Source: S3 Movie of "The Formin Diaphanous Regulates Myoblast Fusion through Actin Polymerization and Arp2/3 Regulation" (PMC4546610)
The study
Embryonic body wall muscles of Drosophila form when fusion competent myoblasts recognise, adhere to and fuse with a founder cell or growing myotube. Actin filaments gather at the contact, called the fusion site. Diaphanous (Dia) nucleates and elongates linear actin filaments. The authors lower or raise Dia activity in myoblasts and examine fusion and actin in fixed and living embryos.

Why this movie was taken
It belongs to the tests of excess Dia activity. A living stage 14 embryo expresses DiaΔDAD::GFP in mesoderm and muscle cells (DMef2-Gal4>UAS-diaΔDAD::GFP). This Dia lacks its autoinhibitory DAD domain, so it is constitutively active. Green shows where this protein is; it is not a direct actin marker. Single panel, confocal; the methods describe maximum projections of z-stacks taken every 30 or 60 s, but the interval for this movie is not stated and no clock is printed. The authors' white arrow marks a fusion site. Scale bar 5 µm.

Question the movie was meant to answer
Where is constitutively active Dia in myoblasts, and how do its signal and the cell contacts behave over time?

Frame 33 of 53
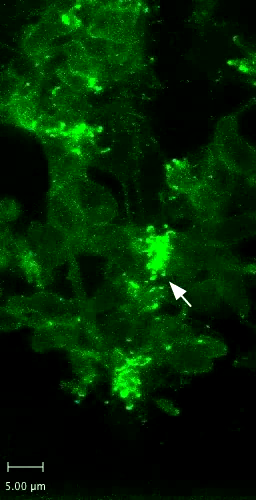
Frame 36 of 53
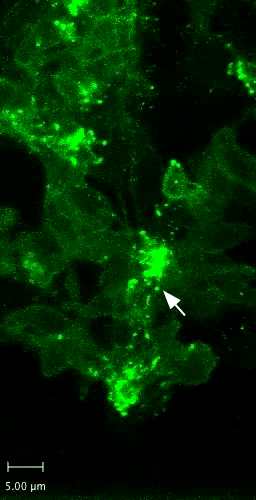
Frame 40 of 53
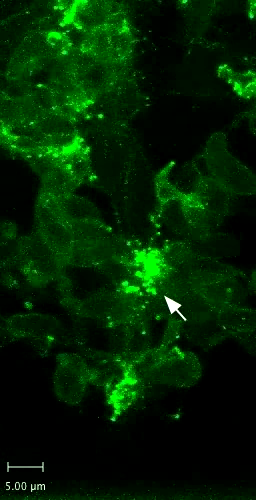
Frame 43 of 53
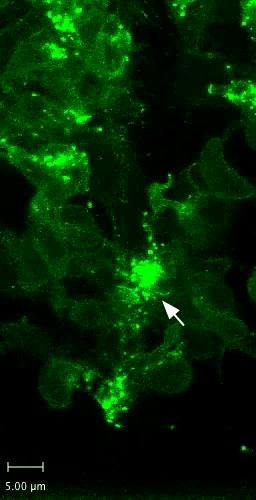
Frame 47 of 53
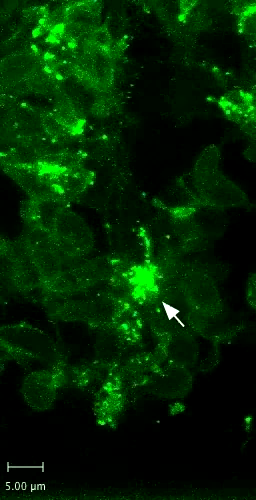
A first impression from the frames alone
As a neighbouring myoblast process retracts, the Dia beads between it and the core become a rod attached to the core. Seen: the myoblast becomes angular with a bright tip (frames 34-38), then a hooked process with beads leading from it to the core (frames 40-44). The process thins and is essentially gone by frames 46-47, while the beads consolidate into a rod 4-5 µm long joined to the core, which breaks (frames 49-50) and refills as a hook (frame 52). The order is beads, then process loss, then rod. Inference: the rod could be a tether or a piece of the neighbour's process left stuck to the core, a core-borne protrusion that grew after contact, or Dia redistributing along a shared edge. Material left behind by a failed contact would be a distinct outcome from fusion or clean separation.

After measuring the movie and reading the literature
Protein rod builds up as neighbour's arm withdraws
At one stalled muscle-cell contact in one fly embryo making an always-on form of the actin builder Diaphanous, spots of this protein joined into a 4 micrometre rod while a neighbouring cell's arm shrank, but the movie cannot show which cell owns the rod or whether the two changes are linked.

What cannot be tested comes first: which cell owns the rod. All muscle cells carry the same label, depth is projected away, and this is 1 event in 1 embryo.

Myoblasts with constitutively active Diaphanous adhere but do not fuse, and their contacts carry bright Dia cores with beads and fine protrusions. The first reader proposed that as a neighbouring myoblast's process retracted, beads between it and the arrowed core became a rod.

The appearance of the rod is real. The gap between core and distal bead stays dark through frame 39, beads cross it in frames 40-44, and a continuous rod is present by 46-48, 4.3 µm long at frame 46. The neighbour's arm falls from about 62,000 units to 16,000 at frame 46 and 3,000-6,000 afterwards. Splices, brightness changes and drift do not produce this. The strict order is not right: arm loss begins at frame 39, as bridging starts. A thin remnant of the arm lasts to frame 52, and the 'break' at 49-50 is a dimming.

A missed detail matters. A bead sits about 7 µm from the core, at the later far end of the rod, in 13 of 14 frames from 34 to 47. The same test at other angles finds a bead in at most 9 of 14. So the far end was probably there before the rod, although bead identity is not proven and it is missing at frame 41.

I favour, at about 0.45, a protrusion from the core side joining that bead. The chain near the core brightens first and the last weak link is just short of the bead; but the gap fills in one step at frame 40, with strands from the arm. Arms of at least 2.4 µm occur in 15 of 156 core-frames, and one bridge at another core forms beside a cell that stays in place. I withdraw my earlier argument from late rod growth: it depends on the box, and the wider neighbour was still dimming. The strong opposite trends of rod and arm are not evidence of transfer. A left-behind tip, a shared edge and an arm leaving the imaged depth all remain open.

The source paper uses this movie to report Dia-tipped protrusions that extend and retract, and Figs 5 and 7 show such contacts, but not this sequence. Related work reports dynamic or long-lived Dia filopodia. This is one more instance of a known kind of protrusion, with a modest lead for two-colour mosaic imaging.

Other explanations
1. Part of the neighbour's process left on the core, about 0.25. For: held bead in 13 of 14 frames; link to the arm falls to 23-36 by 46-52; strands from the arm's corner at frame 40. Against: chain near the core brightens first; no pinch-off seen; frame-to-frame changes of rod and arm unrelated (-0.07).
2. Dia gathering along a shared edge of the dim cell under the rod, about 0.15. For: rod curves beside a rounded cell; DiaΔDAD is enriched at contacts. Against: discrete beads, far end hooks over at 48-52.
3. Arm leaving the imaged depth with an unrelated rod overlapping it, about 0.15. For: maximum projections, core drifts 91 px, neighbour's bright body also dims from 57k to 25k, as withdrawal from depth would give. Against: gradual shape change, steady overall brightness. Without z-slices this cannot be tested.

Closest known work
Nearest: PMC4546610 (opened, passages and figures), the same movie: Dia-tipped protrusions extending and retracting at contacts. Left as new: only this one bead-to-rod sequence beside a shrinking arm.
PMC4256407 (opened, passages): wild-type protrusions extend and retract within tens of seconds, Dia decorates them, gain-of-function Dia gives prominent filopodia; pharyngeal muscle, no persisting rod in the passages read.
PMC3992947 (opened, passages): DiaΔDAD marks tips and drives long, stable filopodia in D16 cells, embryos and hemocytes; not myoblast contacts.
PMC5047678 (opened, passages): stalled fusion and junction dissolution in kette mutants; no live rod.
PMC6750930 (not opened, abstract): macrophage protrusions leave about 30 nm membrane particles.
PMC7862658 (not opened, abstract): filopodial contacts between migrating myotubes.

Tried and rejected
Transfer judged by anticorrelation (-0.94): rejected, both are trends; frame-to-frame -0.07, p=0.79. Late rod growth as evidence for core supply: withdrawn, box-dependent. Clean growth direction: not found, frame 40 fills at once. Uniqueness by arm length: the rod is longest but arms recur; the measure finds the rod at frame 46 only and loses it once thick, so persistence rests on the path measure. Chance position of the held bead: rejected by the angle control. No rates given, as the interval is unstated.

